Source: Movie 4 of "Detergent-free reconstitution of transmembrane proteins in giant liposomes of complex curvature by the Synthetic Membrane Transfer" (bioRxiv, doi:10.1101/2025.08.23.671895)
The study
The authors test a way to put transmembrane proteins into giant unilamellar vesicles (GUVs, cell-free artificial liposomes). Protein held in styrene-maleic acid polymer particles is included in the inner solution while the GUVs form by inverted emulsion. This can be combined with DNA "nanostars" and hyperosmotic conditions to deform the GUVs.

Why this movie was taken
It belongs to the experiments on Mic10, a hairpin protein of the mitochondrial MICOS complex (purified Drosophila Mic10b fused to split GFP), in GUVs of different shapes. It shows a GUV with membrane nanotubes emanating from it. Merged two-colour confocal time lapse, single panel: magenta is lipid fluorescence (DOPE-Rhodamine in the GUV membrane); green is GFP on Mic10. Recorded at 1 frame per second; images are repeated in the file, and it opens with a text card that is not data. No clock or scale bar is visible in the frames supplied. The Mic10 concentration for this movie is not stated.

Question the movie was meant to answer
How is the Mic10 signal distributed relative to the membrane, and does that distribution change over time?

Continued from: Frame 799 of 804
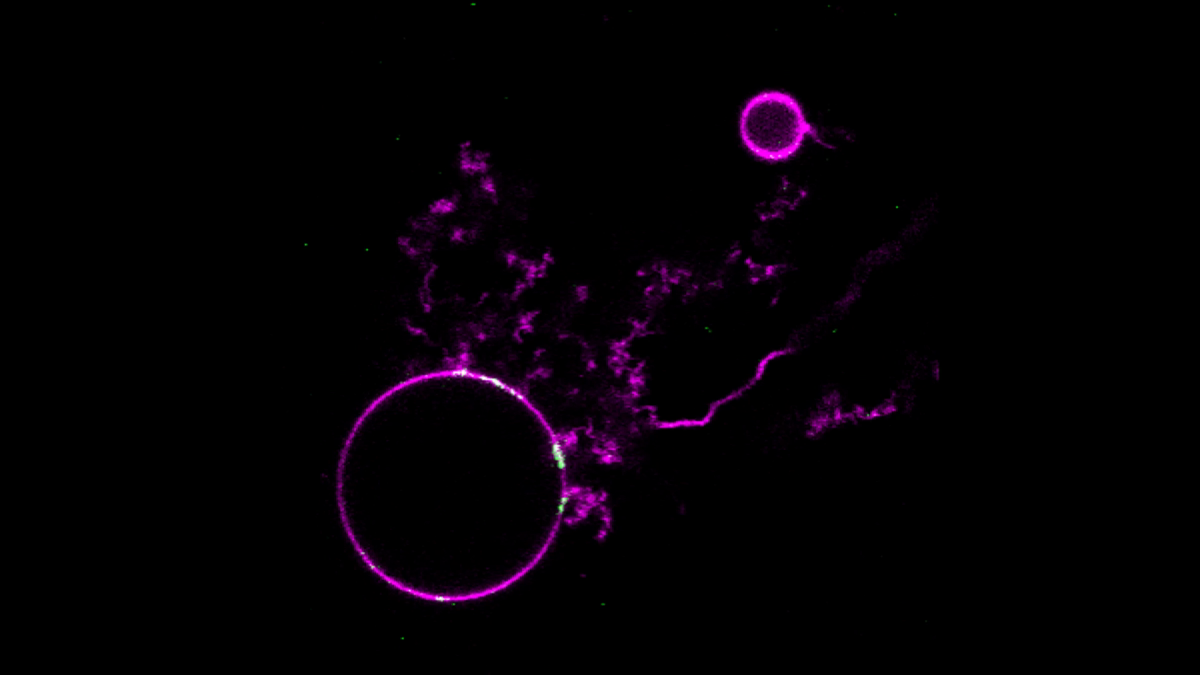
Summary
The system is a cell-free GUV bilayer containing Mic10-GFP, with excess membrane probably stored in outward nanotubes. After the title card (to about frame 203), the file holds 100 images, each repeated for six file frames; at 1 frame per second they span 99 s (frames 205–799).

From the first image, Mic10 is already clustered on the tube-bearing wall, so the movie does not show how the clusters formed. Two clusters at tube bases persist to the end while the slack tubes refold continually, probably by thermal motion. In the first 11–12 s the two necks slide about 8–9° around the vesicle and their clusters go with them, while GFP higher on the wall moves only about 2° (frames 205–271). A later shared shift fits whole-vesicle rotation better (frames 325–397).

Cluster margins change within seconds. The GFP bridging the two clusters disappears in about 4 s (frames 337–361) and later returns briefly (frames 463–475, 715–751); GFP also spreads and retracts below the lower cluster. A tube-free cluster on the opposite wall wanders: it shifts 10–15° while the necks hold still (frames 505–529), then reappears farther on (frame 583). Focus changes probably add to all of these.

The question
Mic10 does not follow the lipid evenly. It forms patches on the GUV wall, most near tube bases, and at equal lipid signal GFP there is some 20–40 times higher than on tubes or bare wall. The distribution is stable where necks are: lipid-marked necks and their GFP shift together to within 1–2° over a total turn of about 16°. It is not stable elsewhere: the bridge, the margins and the tube-free spots come and go. In another movie of this study, Mic10 clusters on a spherical GUV keep no fixed pattern even over 3 s, so lasting positions are not simply what clusters do on a round vesicle, although that movie is blurrier epifluorescence.

Exclusive neck localisation is not shown. GFP also runs along apparently flat wall, and spots lie opposite without visible tubes. One focal plane can hide necks, and a steady cluster may still exchange molecules. The movie cannot show whether Mic10 formed or stabilises the necks.

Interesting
First, the GUV carries its own control: clusters at necks stay with their necks, while a tube-free cluster drifts. Necks therefore probably anchor Mic10, rather than large size merely slowing it. Confidence is moderate, because the drifting signal may be more than one cluster and vesicle tilt can shift apparent positions. Tracking clusters in three dimensions, with and without necks on the same GUV, would test this.

Second, cluster cores persist while the protein between and below them comes and goes, suggesting loose Mic10 around a firmer core. Confidence is low to moderate, because tilt could mimic it. Fast volumetric imaging plus photobleaching of core and edge would help, as would glycine-motif mutants: in fly cells Mic10b forms clusters and, at higher expression, filaments that depend on conserved glycines [PMC10803214].

Third, the tubes are not emptier than the rest of the membrane. For the same lipid signal their GFP is about as low as on bare wall, so dispersed Mic10 shows no sign of avoiding tube curvature; what stays off the tubes is the clusters. Nor is this a fixed rule, since another movie of this study shows Mic10 clusters moving along a nanotube. Confidence is good for the comparison, low for a cause, and both signals are near the detection floor. Pulling tubes of known radius from GUVs with dilute and with clustered Mic10, and comparing GFP/lipid ratios, would separate curvature preference from trapping of clusters at necks.

